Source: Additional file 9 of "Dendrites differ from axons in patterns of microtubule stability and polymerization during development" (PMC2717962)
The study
The authors compare microtubule stability and polymerization in axons and dendrites of cultured rat hippocampal neurons, using immunostaining of fixed cells and live imaging of tagged EB1.

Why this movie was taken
It is a comparison with another cell type that extends processes. PC12 rat pheochromocytoma cells were treated with nerve growth factor (50 ng/ml) to take on a neuron-like phenotype; their neurites do not differentiate into axons or dendrites. The cell expresses EB1-GFP, which binds the plus-ends of growing microtubules; a growing end can appear as a bright moving spot ('comet') that tracks in the direction of growth. Anterograde means toward the neurite tip, retrograde toward the cell body. Single panel, one greyscale fluorescence channel, single focal plane, live at 34.5 to 36°C, no drug treatment stated. 31 frames; the interval for this movie is not given (in general, 600 ms continuous exposures, or time series with 750 ms or 1 s exposures). No clock or scale bar visible.

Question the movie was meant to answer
Where along the neurites of a PC12 cell, if anywhere, do microtubules polymerize, and in which direction?

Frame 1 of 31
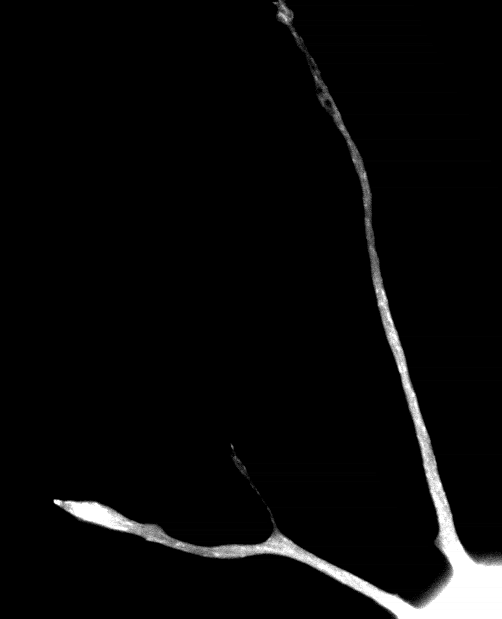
This PC12 cell, driven by NGF into a neuron-like state, has put out two neurites from its cell body: a long, tapering one ending in a small, irregular tip, and a shorter, thicker one with a swollen end and a very thin side branch. Microtubules fill such processes as structural support and as tracks for motor-driven transport. Each grows mainly by adding tubulin at its plus end, where EB1 binds the newly added lattice and falls off as that lattice matures, so a growing end carries a short EB1-GFP comet. The movie therefore asks where ends are growing and, through their direction, how microtubules are oriented in neurites that are neither axon nor dendrite.

Much of the EB1-GFP here is probably unbound and fills the cytoplasm, so the saturated cell body and the bright swollen tip mostly reflect thickness and cannot be read as sites of intense polymerization. Against that background, short streaks lie along the long neurite's shaft, candidate growing ends, though only movement can confirm them or give their direction. Near its distal end, small dark gaps are probably vacuoles or organelles that exclude the protein. The side branch holds little cytoplasm, and whether microtubules grow into it is still open.

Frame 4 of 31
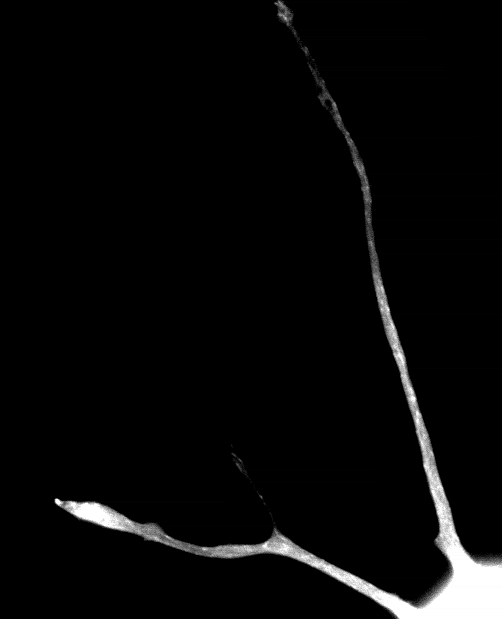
Microtubule ends are growing in both neurites and in the side branch, and not all in one direction. In the long neurite, EB1-GFP streaks in the proximal half advance toward the tip by similar small steps in every frame while the shaft stays in place, as expected if EB1 binds fresh lattice at moving plus ends and leaves the older lattice behind. Beyond the branch point, the shorter neurite also carries streaks moving outward.

The side branch shows the clearest opposite growth. A bright EB1-GFP spot in its middle moves steadily toward the branch point from frame 1 to frame 4, while fainter signal farther out shifts toward the branch tip. Where the branch joins its parent neurite, another spot moves a short way toward the cell body. Some plus ends therefore probably face the cell body, although small EB1-GFP-bearing cargo hauled by motors could look similar.

Neither neurite visibly extends or retracts. The thin distal part of the long neurite and the side branch grow fainter, most likely because bleaching affects their small EB1-GFP pool visibly first; this is not evidence that polymerization stopped.

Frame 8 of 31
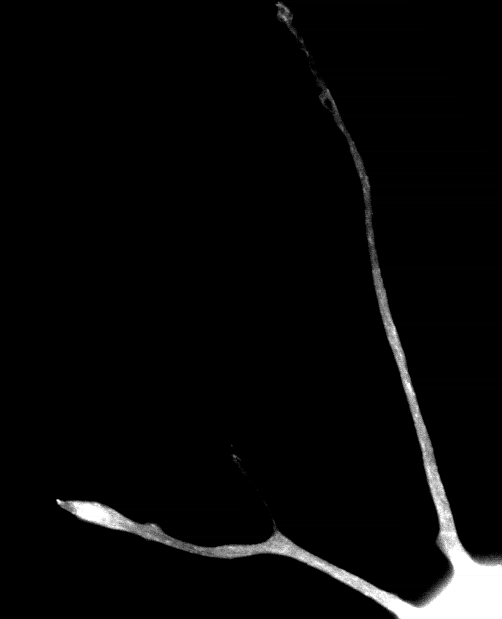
Anterograde microtubule growth continues along the long neurite. The mid-shaft EB1-GFP streak steps tipward again in successive frames, then runs into a brighter patch where several signals overlap by frames 7 and 8. In the thin distal shaft, two further points also move toward the tip, so plus ends are advancing far from the cell body as well as near it.

The side branch's spot keeps its retrograde course, now nearer the branch point and much dimmer. A steady run in one direction suits a growing plus end that faces the parent neurite, although the faint signal leaves room for a moving particle. In the parent, the spot that left the junction pauses and then moves on toward the cell body. Oppositely oriented microtubules thus probably share these neurites, with plus-end-out ones in the majority.

A small side bulge on the shorter neurite flattens slightly and the long neurite's tip changes shape, probably through local membrane and actin remodelling. Neither neurite visibly lengthens, so this polymerization is not coupled to outgrowth on this timescale.

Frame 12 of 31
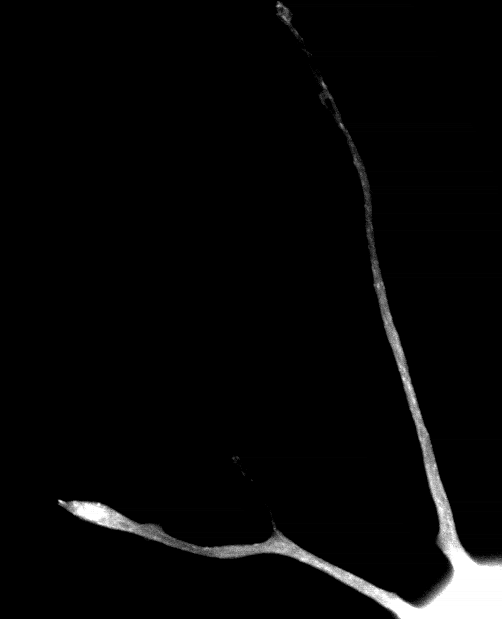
Plus ends now advance tipward at several places in both neurites. In the long neurite, a streak in the proximal half and another just below mid-shaft move steadily toward the tip, and bright points in the thin distal shaft do the same, so polymerization is visible there too. The brightest mid-shaft patch stays nearly fixed through frame 11 and then becomes less distinct. With other ends advancing toward it, successive ends crossing one spot is the likeliest reading, though a paused end or a bundle holding EB1 could add to it. In the distal half of the shorter neurite, two comets run toward the swollen end, one of them among the faster seen so far.

A weaker signal in the proximal long neurite moves the other way, toward the cell body, which suggests a minority of oppositely oriented microtubules.

In the side branch, the first retrograde spot fades close to the branch point. Two new faint EB1-GFP spots then approach each other, one starting near the tip and heading for the junction, the other starting mid-branch and heading for the tip.

The shorter neurite's side bulge flattens further, while neither neurite clearly lengthens.

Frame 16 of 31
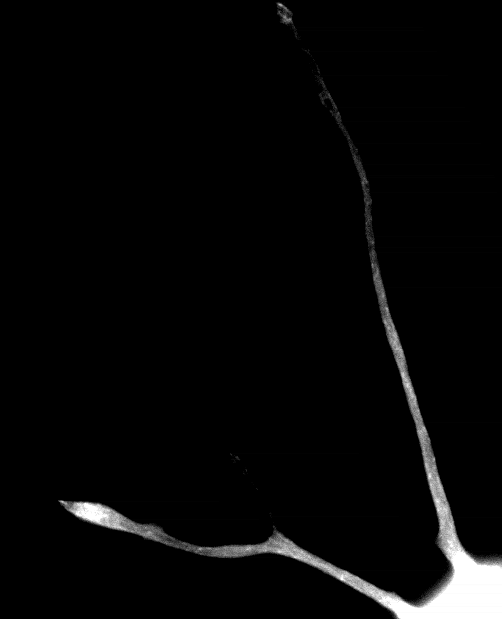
Two oppositely moving EB1-GFP signals cross in the side branch, which is strong evidence that this thin process holds microtubules of both orientations. They coincide at frame 13 and then separate: a short streak runs steadily toward the branch point while a fainter spot continues toward the branch tip. Both are visible at once in frames 14 and 16, so this is not one particle changing course. Motor-hauled cargo cannot be ruled out, but steady, streak-like signals suit comets on growing plus ends. Near the base, a faint signal also moves away from the junction, so ends are probably growing into the branch from its parent.

In the shorter neurite, comets advance anterogradely both before and beyond the branch point, while one weak signal before it creeps toward the cell body. In the long neurite, a streak near the cell body begins a slow, steady advance toward the tip. A mid-shaft signal drifts the other way, crossing anterograde ones, which explains why streaks there brighten and fade within a short stretch.

A bright point in the thin distal shaft moves slightly tipward and then fades, as when EB1 leaves an end that stops growing, though focus or bleaching could contribute. Neither neurite clearly lengthens.

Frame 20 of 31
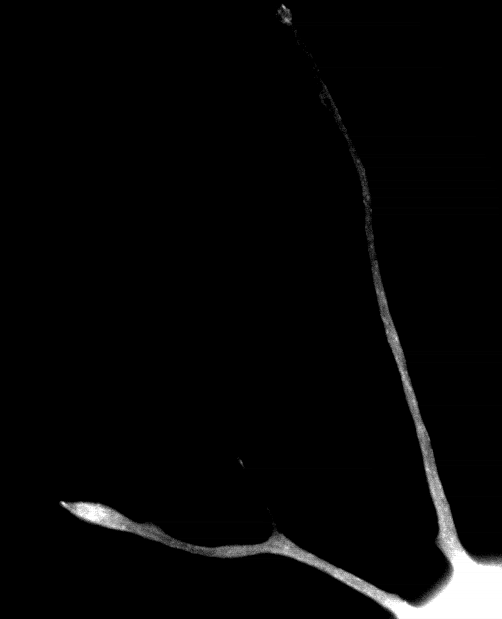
The side branch's two ends have parted, and the one growing tipward now dominates. Its EB1-GFP spot advances in small steps toward the branch tip and gathers into a bright streak aligned with the branch by frames 19 and 20, probably partly because it comes into better focus. The retrograde signal carries on toward the branch point and fades by frame 20, either because that end stops growing or because it becomes too dim to see. Nearer the junction, faint EB1-GFP moves outward from the base, which supports ends growing into the branch from the parent neurite.

In the long neurite, the streak near the cell body keeps the same slow tipward course, a readable anterograde track, and another end advances along the distal shaft. A mid-shaft signal moves toward the cell body across the same frames, so growth there remains mixed but mainly anterograde. In the shorter neurite, comets on both sides of the branch point continue outward.

Neither neurite clearly lengthens, so these growing ends are renewing the microtubule array more than extending the process.

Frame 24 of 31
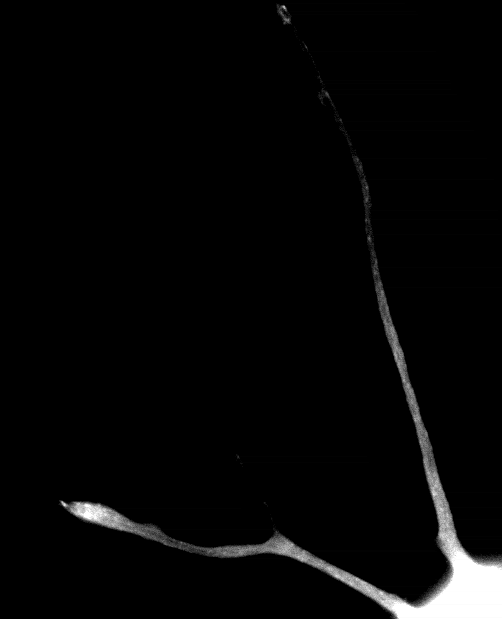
The growing end in the side branch nears the branch tip and its comet weakens. The EB1-GFP streak keeps shifting tipward by small steps, then dims and leaves a fainter spot behind it, as would happen if growth slows where the branch ends, though focus and bleaching also dim this thin process. At the base of the branch, another faint signal moves outward by several steps, so ends are probably still entering from the parent neurite.

In the long neurite, the slow anterograde streak in the proximal quarter continues its steady course. Farther out, a bright EB1-GFP streak appears before the bend of the shaft and steps toward the tip before holding nearly still for two frames, perhaps a brief pause. Points that reappear in the thin distal shaft also move tipward, so they are probably growing ends and the earlier dimming there did not mean that polymerization had ended. Points close to the cell body brighten but do not form a readable track.

The shorter neurite still carries outward-moving comets beyond its branch point. Neither neurite clearly lengthens.

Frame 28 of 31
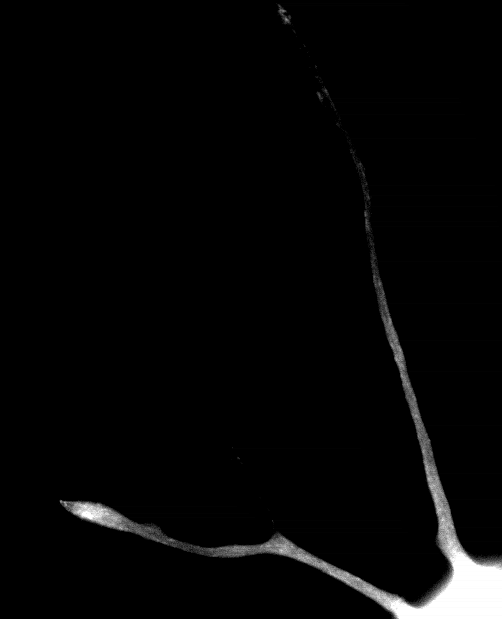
Anterograde growth remains readable in the long neurite. The bright EB1-GFP streak that had paused before the bend moves tipward again through frame 28, and the slow streak in the proximal quarter keeps its course. Another signal nearer the cell body also steps outward, while a weaker one between them shifts toward the cell body, so the mixture of directions persists with plus-end-out growth in the majority. In the shorter neurite, ends likewise continue outward beyond the branch point.

In the side branch, the tipward-growing end reaches the end of the branch by about frame 26 and is then lost, probably because it stops growing and sheds EB1 or becomes too dim to see. What remains is a spot that stays in place and another close to the tip, neither of which behaves like a moving comet. Near the branch base one spot fades and another appears closer to the junction, too briefly to give a direction.

The long neurite's loop-like tip becomes jagged without clear advance, probably through local membrane and actin remodelling.

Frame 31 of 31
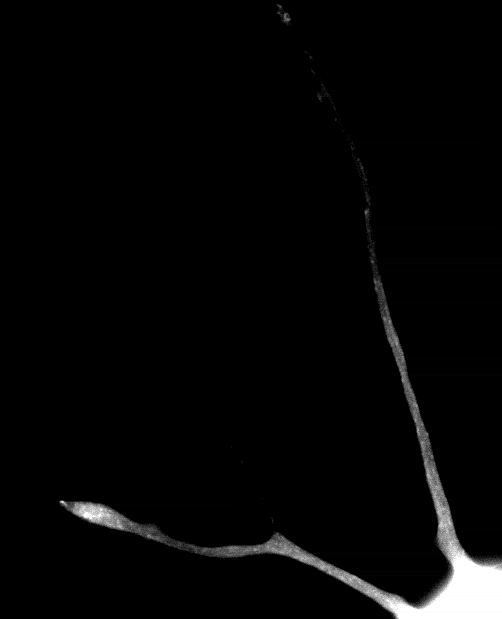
Microtubule ends are still growing, mainly anterogradely, as the movie closes. In the long neurite, the bright EB1-GFP point at the bend of the thin shaft is the end that has been advancing toward it from before the bend. The slow streak in the proximal shaft takes its last tipward steps after a run of about twenty frames, and points in the distal shaft also move outward. A sharp proximal streak at frame 30 probably belongs instead to the signal moving toward the cell body.

The side branch now shows only faint spots near its end and base, so growth there is no longer readable. This does not undo the earlier crossing of oppositely moving signals.

The cell's neurites therefore contain microtubules that polymerize along most of their length, mostly plus-end-out with a retrograde minority. In other work, mature axons are almost uniformly plus-end-out, while immature axons are mixed [PMC9550224], as are vertebrate dendrites [PMC12718633]. The mixture here fits neurites that have become neither. Since neither neurite lengthens, this growth probably serves microtubule turnover more than outgrowth.

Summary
NGF has driven this PC12 cell to build two neurites, one long and one shorter with a thin side branch, supported by microtubules that also serve as transport tracks. EB1-GFP marks fresh lattice at growing plus ends, above an unbound pool that fills the cytoplasm. Throughout the movie, comets advance within neurites whose outlines hardly move. Most run toward the tips: several in the long neurite's proximal and middle shaft from frame 1, others in its thin distal shaft, and many along the shorter neurite. One slow end in the proximal long neurite can be followed from frame 12 to 31, another up to the bend from frame 21 to 31. A minority run toward the cell body. In the side branch a retrograde signal moves to the junction (frames 1–11), then a retrograde and an anterograde one cross at frame 13; the first fades by frame 20, the second reaches the branch end by about frame 26. Neither neurite lengthened; the shorter one's pointed tip drew back slightly. Overall dimming is mostly bleaching. The interval is unknown, so I give frames, not speeds.

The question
The movie answers it. Microtubules polymerize along most of the length of both neurites, including the long neurite's thin distal shaft, and in the side branch. Growth goes in both directions but is mainly anterograde. Line-like tracks lasting seven frames numbered about 30 anterograde to 13 retrograde in the long neurite and 16 to 3 in the shorter one, where about two in each direction would arise by chance in each neurite. The shorter neurite is therefore almost wholly anterograde, its best retrograde candidate running from the branch point toward the cell body (frames 1–17). These are estimates, because crowded comets overlap. Steady, streak-like movement at similar rates in both directions suits growing ends, though motor-hauled cargo is not excluded for single faint spots. Most plus ends thus point outward, with a minority facing the cell body, unlike a mature axon. The swollen end of the shorter neurite and the cell body are too bright to read.

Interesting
1. The shorter neurite's pointed tip draws back slightly between frames 1 and 20, then holds, while its swollen end stays and comets keep arriving from the shaft. Membrane and actin may retract there without microtubule loss. I am fairly sure of the movement and unsure of the cause. Co-imaging labelled actin and tubulin, with and without an actin inhibitor, would test it.

2. Dark gaps in the long neurite's distal shaft shrink or change shape: two are clear at frame 1, one by frame 8, and only an irregular remnant at frame 31. They could be vacuoles or organelles moving or collapsing, or spaces between thin strands of cytoplasm. I am moderately sure of the change, but dimming hides detail. A membrane dye plus a fluid-phase tracer would distinguish these.

3. Oppositely moving ends cross in the very thin side branch (frames 9–19), so even a process with little cytoplasm seems to hold microtubules of both orientations. Some could have turned into it from the parent neurite, or been nucleated or slid inside it. I am fairly sure of the crossing and less sure that both signals are comets. Faster imaging with labelled tubulin, then low-dose nocodazole to suppress comets, would help.

